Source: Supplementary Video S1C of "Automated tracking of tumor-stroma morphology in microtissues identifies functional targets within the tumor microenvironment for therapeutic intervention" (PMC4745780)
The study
The authors grow human prostate cancer cells with cancer-associated fibroblasts (CAFs) in thin layers of extracellular matrix gel, film them live for up to weeks, and build automated image analysis to measure both cell types.

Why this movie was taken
It is one of a set comparing the same co-culture in Matrigel, collagen type I, or a 1:1 mixture (probably the mixture here). LNCaP tumour cells have no colour and are seen in phase contrast (grey); PF179T CAFs express GFP (green). Cells were seeded as single cells, about two tumour cells per CAF, in 2% serum, with no drug treatment described for this set. Single panel, Incucyte FLR, phase contrast overlaid with green fluorescence. The culture lasted 14 days; the stated setting is one image per hour (330 frames here). No clock or scale bar is printed.

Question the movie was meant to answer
How do the shape, movement and arrangement of the fibroblasts and the tumour cells change over time in this gel?

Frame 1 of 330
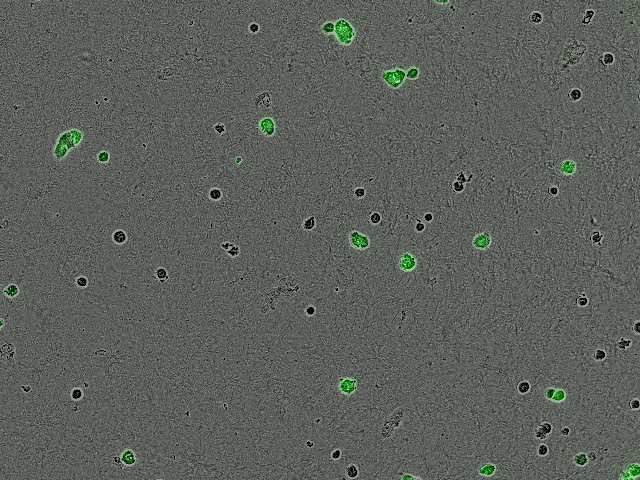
This co-culture rebuilds a small piece of prostate tumour: LNCaP epithelial cancer cells and PF179T fibroblasts share a thin matrix gel, with GFP marking the fibroblasts. In other 3D cultures, fibroblasts grip collagen through integrins, extend actin- and microtubule-supported protrusions, and pull and remodel the fibres with actomyosin force and proteases. LNCaP cells hold together through E-cadherin and tend to grow as compact, poorly invasive clusters. The experiment asks how each type behaves in this gel, and whether the fibroblasts' movement and pulling rearrange the tumour cells.

At the start neither population has organised. The fibroblasts are still rounded or slightly oval, with no long processes, as expected of cells detached for seeding that have not yet built adhesions to the matrix. They are mostly larger than the unlabelled round cells, which are probably single LNCaP cells. Most cells sit far apart, so early contact is limited to a few pairs and small groups, including a GFP-positive cell touching a dimmer neighbour. Some ragged, dark bodies are probably dying cells or fragments from seeding. The fine fibrous texture between cells fits a gel containing collagen, but cannot tell the mixture from pure collagen, and shows no clear sign yet of fibres drawn into tracts.

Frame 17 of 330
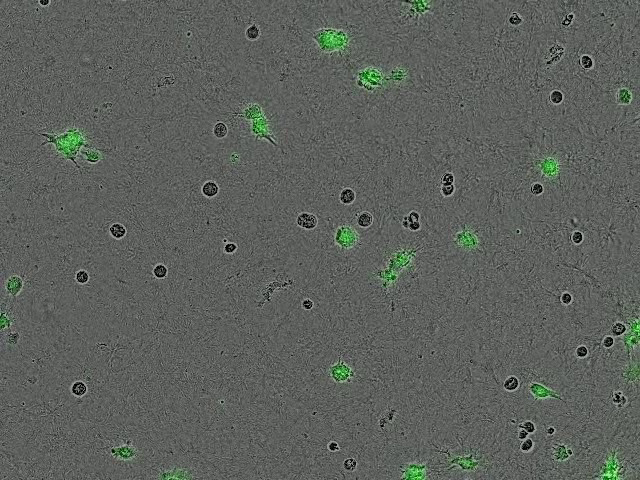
The fibroblasts are gaining a grip on the matrix, while the tumour cells stay round. For roughly the first eight hours (at the stated hourly interval) most GFP-positive cells stay compact, with only a few early processes. Fine spikes then become common, and by now many cells are star-shaped and a few have long, tapered processes. This lag probably covers integrin adhesion assembly and actin-driven probing of fibres; in pure collagen other fibroblasts spread within about 6 h [PMC2764386]. Relative to the gel most cell bodies have barely travelled, so anchoring and spreading precede migration. One fibroblast stretches into two lobes; division is not clear.

The gel itself is already moving. Cells and debris on the far side shift steadily inward while the near side hardly moves, shortening the field by about 4%. Over a third of this comes in the first two hours, while the fibroblasts are still round, and the presumed Matrigel-only companion culture, whose fibroblasts stay round, drifts in the same way. Matrix settling is therefore at least as likely as fibroblast pulling.

The LNCaP-like cells send out no comparable protrusions, but several look larger, probably through recovery or growth. Two small neighbours move together into a cluster. Some ragged bodies were probably viable, since they rounded up into smooth cells or a compact pair.

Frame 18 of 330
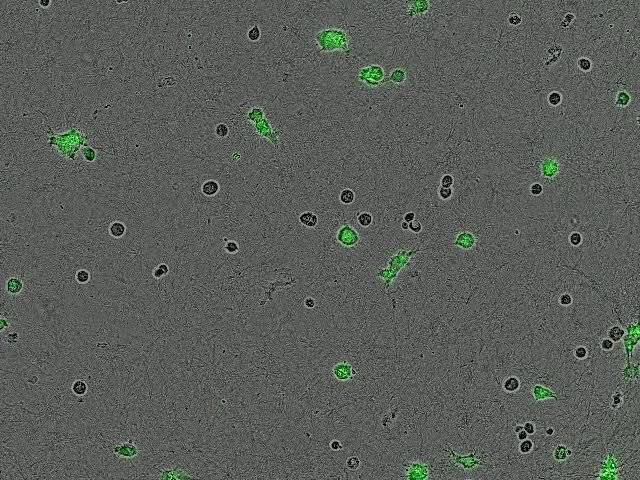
The fibroblasts stay anchored where they were, but many draw in their fringe of fine spikes and look more compact. Long processes also change: the large star-shaped cell loses its longest tapered arms, and the two-lobed cell's tail becomes shorter and broader. Protrusions at this stage are therefore probably still exploratory, withdrawn by actomyosin when their adhesions fail to mature. However, so many cells changing together within one interval, while the matrix fibres also sharpen, suggests a focus shift or a brief disturbance of the culture, so I would not read this as a coordinated biological retraction. Not all cells round up: a fibroblast on the far side keeps a long process toward a GFP-positive neighbour.

The LNCaP-like cells remain round and nearly stationary. One that looked single now has two lobes, perhaps dividing or revealing an overlapping neighbour. The small three-part cluster shifts its arrangement but stays together, consistent with cell–cell adhesion.

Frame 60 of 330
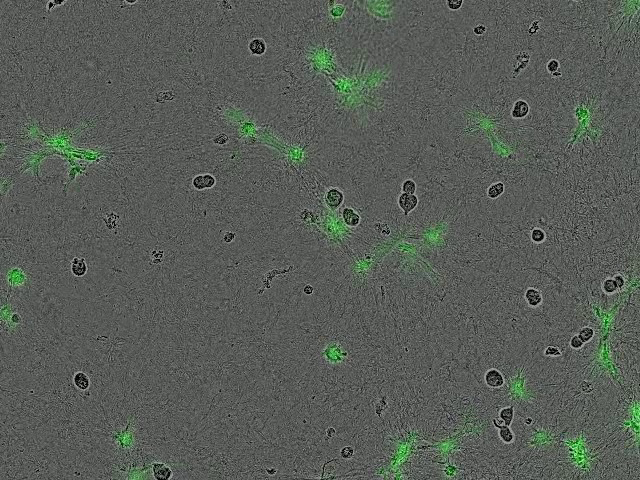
The fibroblasts spread into thin, spiky or elongated forms and link into chains, while the gel keeps drawing together. Over about 42 hours the tumour cells on the far side drift steadily inward and those at the upper and lower margins converge, with ragged, apparently dead bodies moving with them. Such shared motion is passive transport: the field shortens by about 7%, no faster than before the fibroblasts spread. Fibroblast actomyosin pulling through integrins may contribute, since collagen gels compact only when they hold cells [PMC6650198]. But the presumed Matrigel-only companion culture drifts similarly with rounded fibroblasts, and the presumed pure-collagen one hardly moves despite well-spread ones, so compaction of the matrix itself is the stronger explanation.

The two-lobed fibroblast separates into two bodies joined by a long bridge, through division or a stretched pair. Another outpaces the local drift and reorients its processes, so it is truly migrating.

The LNCaP-like cells do not elongate, but many enlarge; one becomes a doublet, probably by division, and a pair grows a short pointed tip. Two now abut the central fibroblast. Others disintegrate, including the three-part cluster and the two-lobed cell I thought might be dividing, so their earlier shapes probably did not signal healthy growth.

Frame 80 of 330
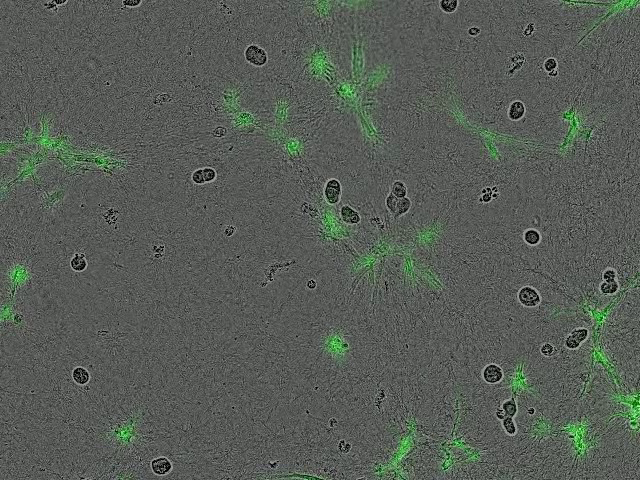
The fibroblasts are shifting from exploratory, spiky spreading to building a branched network, probably by stabilising a few long, microtubule-supported processes along fibres. One stretches into a long curve whose branch reaches toward its GFP-positive neighbour; the pair near the far margin thickens its arms into an X-like link. The bridged halves loosen their straight connection and each grows its own branch, favouring two cells. Several other fibroblasts stay spiky and almost fixed, so the response is uneven.

The LNCaP-like cells keep to compact growth. Several enlarge, the cell above the central fibroblast becomes two-part, probably through division, an isolated cell splits into a doublet by mid-interval, and one pair closes its cleft before a boundary returns, as E-cadherin adhesion could do. The pair with a pointed tip becomes a three-part cluster that keeps a blunter, pointed base without lengthening it, so there is no sign of invasion. Another cell breaks into blebs within about four hours, resembling apoptosis.

Inward drift continues among tumour cells and debris at roughly half its earlier pace, so the gel is approaching a resting shape.

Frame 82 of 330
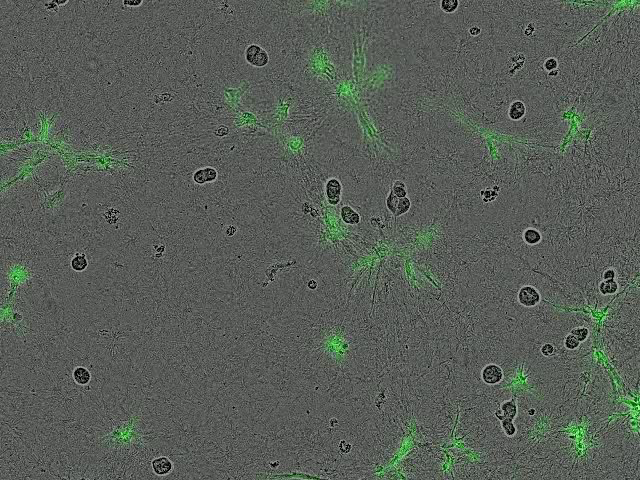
The fibroblast network keeps its overall layout over these roughly two hours, but individual arms are still being remodelled. Near the far margin, one cell's faint side arm becomes a distinct, tapered process aimed at an enlarged LNCaP-like cell. It probably extends by actin-driven growth along a fibre, though a focus change could sharpen it, and contact is not clear. The fibroblast below loses the middle of its side branch, leaving a dim distal remnant, as if its trailing adhesions outlasted the retracting arm. So even in this branched network, some branches are still temporary.

The LNCaP-like cells show small shape changes without migrating. The doublet away from the fibroblasts shows its cleft again; it first split about twelve hours earlier, so its daughters are rounding apart and pressing together rather than dividing now. The pair beside the network also deepens its cleft but stays attached, consistent with flexible cell–cell adhesion. Further gel contraction is too small to resolve over this interval.

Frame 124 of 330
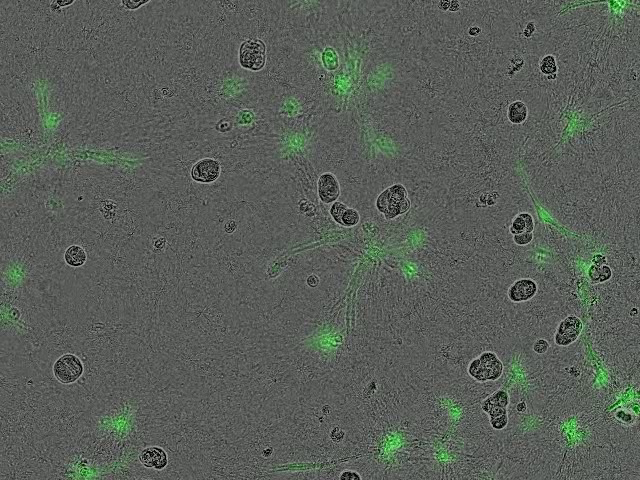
The tumour cells have entered a growth phase, turning singles and pairs into small, compact clusters over about 42 hours. The LNCaP-like cell beside the network splits into a doublet within seven hours and later has three parts. Others elongate, cleave, then smooth their outline again, suggesting division followed by E-cadherin-driven compaction. One far from the fibroblasts simply enlarges. One neighbour in a small group turns ragged, so some death continues.

The fibroblasts keep rearranging. One leaves its branched position, becomes a spindle and slips past that doublet to join the far-side chain, leaving the doublet nearly in place: true migration with little drag on the tumour cells. Another, which had sat under the central tumour pair, lets go of it around mid-interval and stretches away toward a ragged body, so fibroblast–tumour contact need not last. The arm aimed at the enlarged LNCaP-like cell retracts. The central hub fibroblast sends a long arm to a GFP-positive neighbour. A fibroblast above rounds up, perhaps for division or after detaching. Fewer spikes elsewhere may partly reflect defocus.

Drift is modest and uneven, so contraction has probably slowed.

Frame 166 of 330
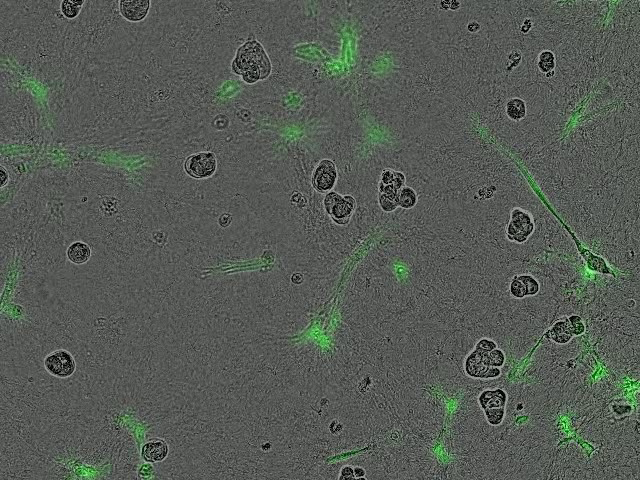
The fibroblasts are reaching the tumour clusters directly, but some of them are probably dying. Three lose their GFP within an hour each, around days 6.6 to 6.7. Near the lower margin a rounded cell goes dark and leaves a pale ghost; in the upper group a small cell leaves a rounded ghost; and the central hub fibroblast vanishes with its arms, although it had held for about two days. Neighbouring fibroblasts keep their signal, so this is not an imaging change; sudden loss of soluble GFP suggests a ruptured membrane. Only a long arm from the fibroblast below remains where the hub was.

On the far side, one fibroblast draws out a very long process over roughly a day and ends against a cluster that becomes tapered and GFP-overlapped, from wrapping, stretching or a fibroblast lying over it. A neighbour first touches a small round cell, then extends past that spot to a larger cluster; the small cell probably joined it or was taken up. The fibroblast that had stretched to the ragged body rounds up there, then elongates outward. The rounded fibroblast above respreads without clear division.

Several LNCaP-like clusters gain lobes and an oval cell becomes a doublet, consistent with proliferation held together by adhesion. Two isolated cells stay single. Drift is now very slight.

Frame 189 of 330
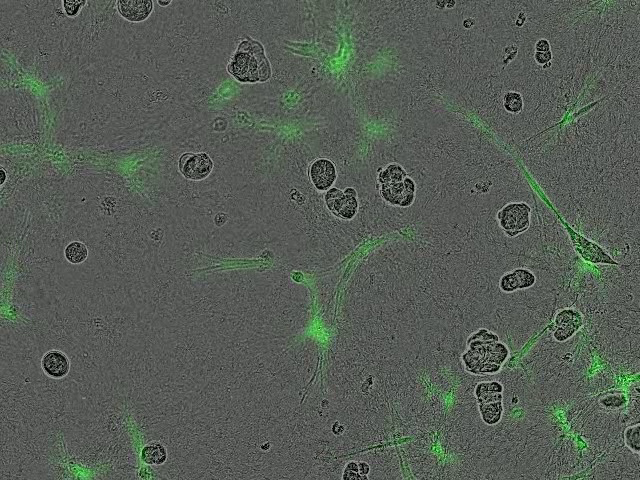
The fibroblasts remodel the space between the clusters, while adhesion keeps the tumour cells in compact groups. Another fibroblast is lost first: a compact GFP-positive cell beside the older arm, already rounding after the hub vanished, goes dark within an hour and leaves a small dark speck, probably another death. A faint GFP-positive tip then appears at the end of the older arm, away from that speck, and later joins the arm into one long process.

The central fibroblast builds a second arm within about eight hours and keeps it, ending late in the interval against a small round body that had lain there unlabelled and is now edged with GFP; a trailing process grows opposite.

On the far side, a fibroblast still attached to one cluster now reaches the large neighbouring cluster too. The clusters come no closer, so this bridge shows contact without effective pulling. The tapered body on the long process alternates between lobed and drawn-out shapes, more like a tumour cluster stretched or covered by the fibroblast than the fibroblast alone.

The bridged cluster and a lobed central one become smoother, as E-cadherin compaction could produce. Clusters also look smaller midway, but recover together, indicating defocus. Drift is no longer clearly inward.

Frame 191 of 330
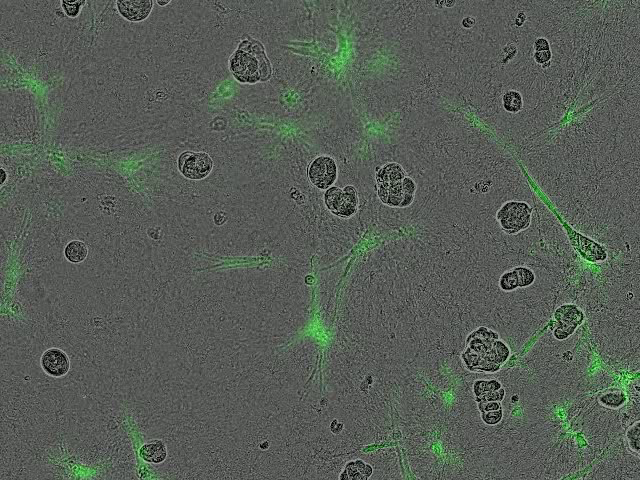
The fibroblast network keeps its layout over these two hours, but individual processes change quickly. The central fibroblast's newer arm straightens and reaches past the small round body that capped it. That body lay in place, separate and unlabelled, for days before the arm arrived; now it shifts sideways with the arm in both hourly steps, so the fibroblast has probably caught it, by adhesion or perhaps by engulfing it. The spindle near the lower margin loses most of its long process within an hour and leaves a short, GFP-bright body, fast enough to suggest adhesion release and actomyosin recoil. The tapered body on the long far-side process later loses its pointed tip, leaving a blunt end, while the process itself persists.

The tumour column below the large bridged cluster gains a cleft in its lowest lobe, probably a completed division, although part of the sharper boundary could be focus. Its parts stay joined, consistent with E-cadherin adhesion. The bridge persists without drawing its two clusters together.

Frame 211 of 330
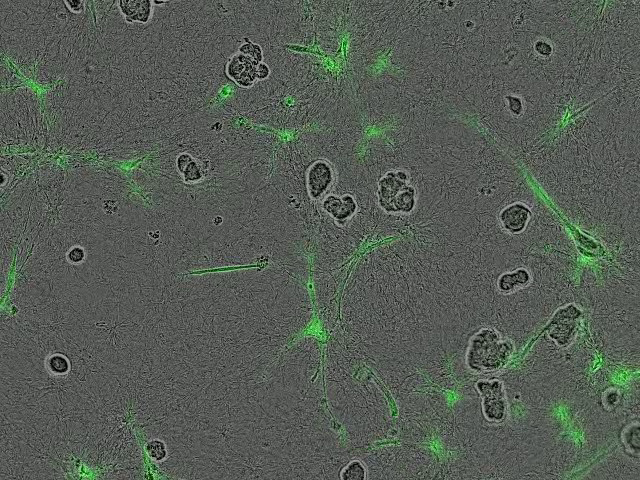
The fibroblasts are still migrating and extending processes over these roughly 20 hours, while the tumour clusters mainly reshape in place. A spindle fibroblast near the lower margin, beside the one whose process recoiled, sends a long curved front toward the central fibroblast by about seven hours. Its rear then shortens while the front holds, consistent with integrin anchorage ahead and actomyosin retraction behind. The central fibroblast lengthens its trailing process toward this neighbour, without clear contact. The captured round body stays within its upper arm, now a small dark inclusion surrounded by GFP, which favours uptake over simple contact. The tapered far-side body regrows a pointed tip and its fibroblast a spiky fringe, so the blunting was temporary.

The smaller bridged cluster smooths and lengthens along the bridge, perhaps under fibroblast tension or adhesive rearrangement. The column's lower cleft closes, so the division I inferred remains uncertain. General tumour-cell shrinkage is probably defocus: sizes recover together midway.

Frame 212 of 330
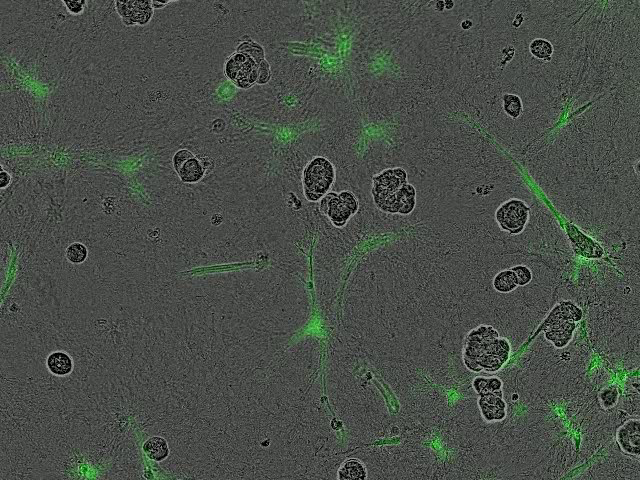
The culture keeps the same architecture over this hour. The LNCaP-like clusters look larger and more sharply divided all together, while many fibroblasts on the near side blur in place and several on the far side sharpen. That mixed pattern fits a shift in focal plane through cells lying at different depths, not sudden growth or a coordinated fibroblast response. It also strengthens the reading that the earlier tumour-cell shrinkage was defocus.

The clearer view shows how the clusters are built. The doublet beneath the isolated round cluster is two distinct cells pressed along a shared boundary, as adhesion after an earlier division would leave them. The tumour column shows separate upper cells joined to a notched lower body, and the smaller bridged cluster is again lobed, so the cleft closure and smoothing I described earlier were probably at least partly focus effects.

The fibroblast bridge still spans its two clusters without bringing them closer, and the long far-side fibroblast keeps its extended process.

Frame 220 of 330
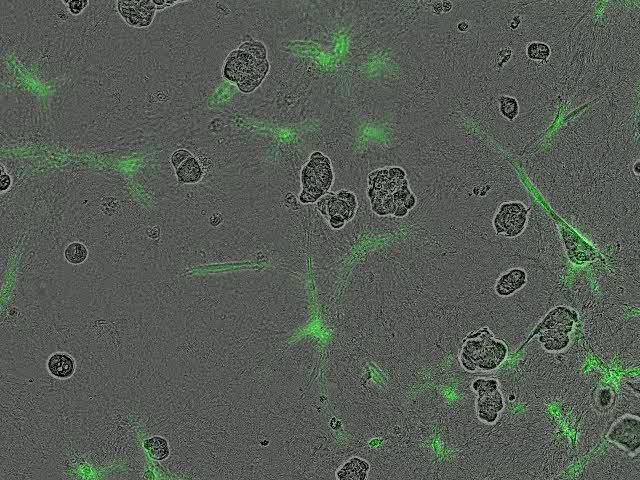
One tumour doublet draws its two cells together over about eight hours, while the fibroblasts withdraw and one is lost. The doublet beneath the isolated round cluster changes from a deep cleft to one smooth oval, seen in similarly focused views, so E-cadherin adhesion and cortical tension probably pressed its cells together. Other clusters show no common tightening: the oval body above the central fibroblast instead grows a rounded lobe within the last few hours, probably from a division or a cell shifting outward.

Near the lower margin, two fibroblasts withdraw at different rates. One loses its long process mostly within three hours; its curved neighbour shortens more gradually toward its upper end, consistent with progressive adhesion release and actomyosin retraction. In the upper group, a small fibroblast that had stayed round loses its GFP within an hour or two and leaves only a dark speck, as the earlier lost fibroblasts did, probably another death. The GFP-positive cell beneath the upper cluster elongates away from it. In the far corner, a cluster turns angular where a fibroblast process meets it, perhaps under local pull. The two-cluster bridge persists without shortening the gap.

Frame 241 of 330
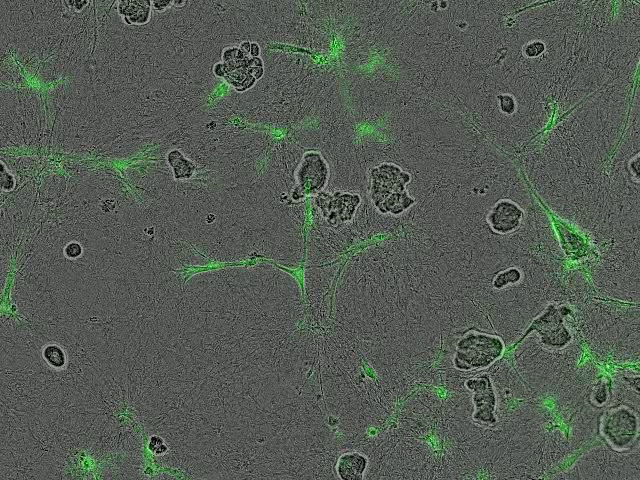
The central fibroblast moves its cell body along an arm it had already laid down, as mesenchymal cells do when integrin adhesions hold ahead and actomyosin pulls the rear. Its star-shaped body stays put for roughly 14 hours while the upper arm advances to the oval tumour cluster. The body then narrows, curves and shifts upward within about seven hours, leaving a faint trailing process. GFP now overlaps the cluster's lower edge, showing contact or overlap, but the cluster is not visibly dragged. The neighbouring spindle fibroblast extends a process early and now meets this cell, rebuilding a branched hub. Near the lower margin, another fibroblast develops a clearer curved link to a small GFP-positive body.

The doublet beneath the isolated round cluster narrows and its cleft reopens, so the compaction I described was not lasting. The upper cluster becomes grape-like, perhaps from looser contacts, though fibroblasts sharpening elsewhere implicates focus. The far-corner cluster loses its angular outline, consistent with relaxed pull. The two-cluster bridge persists.

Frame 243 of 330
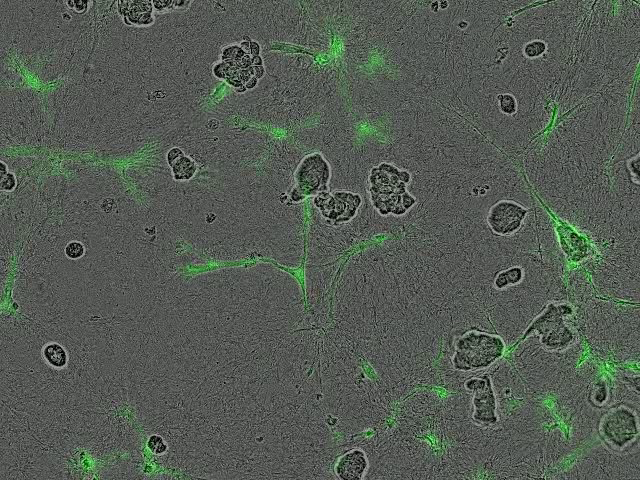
The fibroblast network holds its layout over these two hours, with remodelling confined mostly to its tips. The central fibroblast stays connected to its spindle neighbour and keeps its upper arm overlapping the oval tumour cluster, so the rebuilt hub outlasts its first contact. At the spindle's outer end, a thin side spike gives way to a broader GFP-positive branch, probably as actin-driven extension lets cytoplasm enter a new process. Near the lower margin, the small round GFP-positive body elongates toward its curved link within the last hour, as if regaining grip.

The isolated round cluster develops a blunt point facing the long far-side fibroblast in the first hour and keeps it. A shifted surface cell or local matrix tension could explain this, but no direct fibroblast contact is clear. Several other LNCaP-like groups show crisper cell boundaries, including the doublet beneath it, while many fibroblasts soften; this mostly indicates a focus shift, not simultaneous division or loosening of adhesions.

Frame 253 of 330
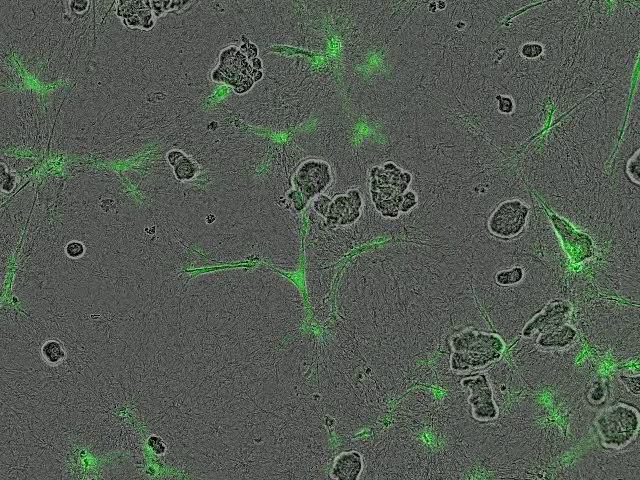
The central fibroblast is now building an anchorage opposite the tumour cells while keeping its hub. Over about ten hours its lower process lengthens away from the oval cluster, branches at the end, and finishes as a GFP-bright, fan-like tip, probably an actin-rich front making new integrin adhesions. The upper arm still overlaps the cluster, whose main part becomes rounder, leaving a distinct lower lobe edged with GFP.

Nearby, the once-curved spindle fibroblast that had shrunk into a short bright body loses its GFP within an hour and leaves ragged dark fragments, while its neighbours stay bright: probably a death, the latest of several, so the network turns over cells as well as processes.

On the far side, the smaller bridged cluster draws in its tapered neck and opens a cleft between two lobes. The bridge thins but still spans the gap, consistent with reduced local tension or the fibroblast withdrawing from the cluster's surface. The tapered far-side body loses its lower fringe and becomes a compact wedge, probably as its fibroblast releases adhesions there. Near the opposite margin, a GFP-positive node appears within the chain where long, straight strands cross: fibroblast processes or aligned matrix.

The isolated cluster's point is no longer seen after the first hour or two.

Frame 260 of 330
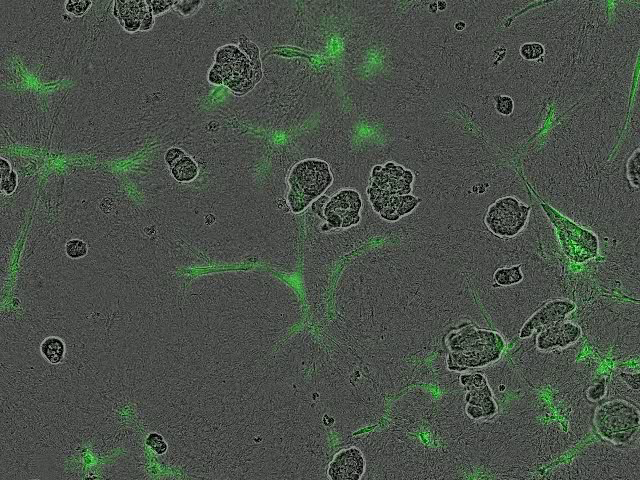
The central fibroblast is consolidating its anchorage on the side away from the tumour cells. Within about two hours its fan-like tip sends out a side branch, and by four hours it forms a splayed fork that persists. Matrix fibres radiate from this fork, probably drawn into line by actomyosin pull through integrin adhesions, though they show clearly only in some focal planes. A GFP-bright swelling appears for an hour or two where the upper arm meets the oval cluster, then thins again, perhaps cytoplasm moving along the arm or a brief grip. Contact remains without visible dragging.

That cluster absorbs its lower lobe into a smoother outline, consistent with adhesive compaction, although focus contributes. The isolated round cluster regains its point toward the long far-side process. Such a point comes and goes, so a shifting surface cell or recurrent local tension could explain it, but no contact is clear. A small doublet below also becomes angular. The two-cluster bridge persists.

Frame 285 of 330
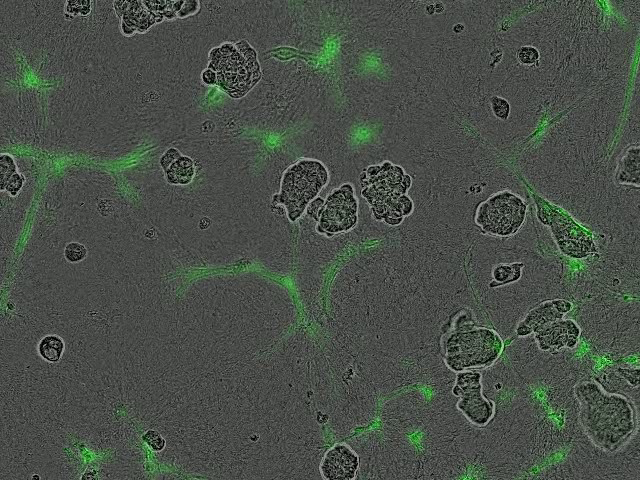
The tumour clusters can now grow by merging as well as by dividing. In the far corner, a small tumour body comes into contact with the large cluster by about eight hours, shares its outline by 13, and then stays on as a broad lobe. E-cadherin adhesion probably seals the contact, while cortical tension rounds the pair too slowly to erase the lobe. A nearby fibroblast process shortens late on, so its pull may have helped bring them together, but this is unproven.

The smaller bridged cluster partly closes its cleft, and its larger partner keeps a finger-like upper lobe, while the bridge persists without shortening. The central hub and its fork also hold.

The body on the long far-side process loses interior GFP and keeps it mainly along one edge, further favouring a tumour cluster sheathed by a fibroblast.

One isolated tumour cell that already carried several small, clear, vacuole-like inclusions gathers them into one large inclusion within about eight hours, probably by fusion; stress or slowed turnover of the compartment could explain it.

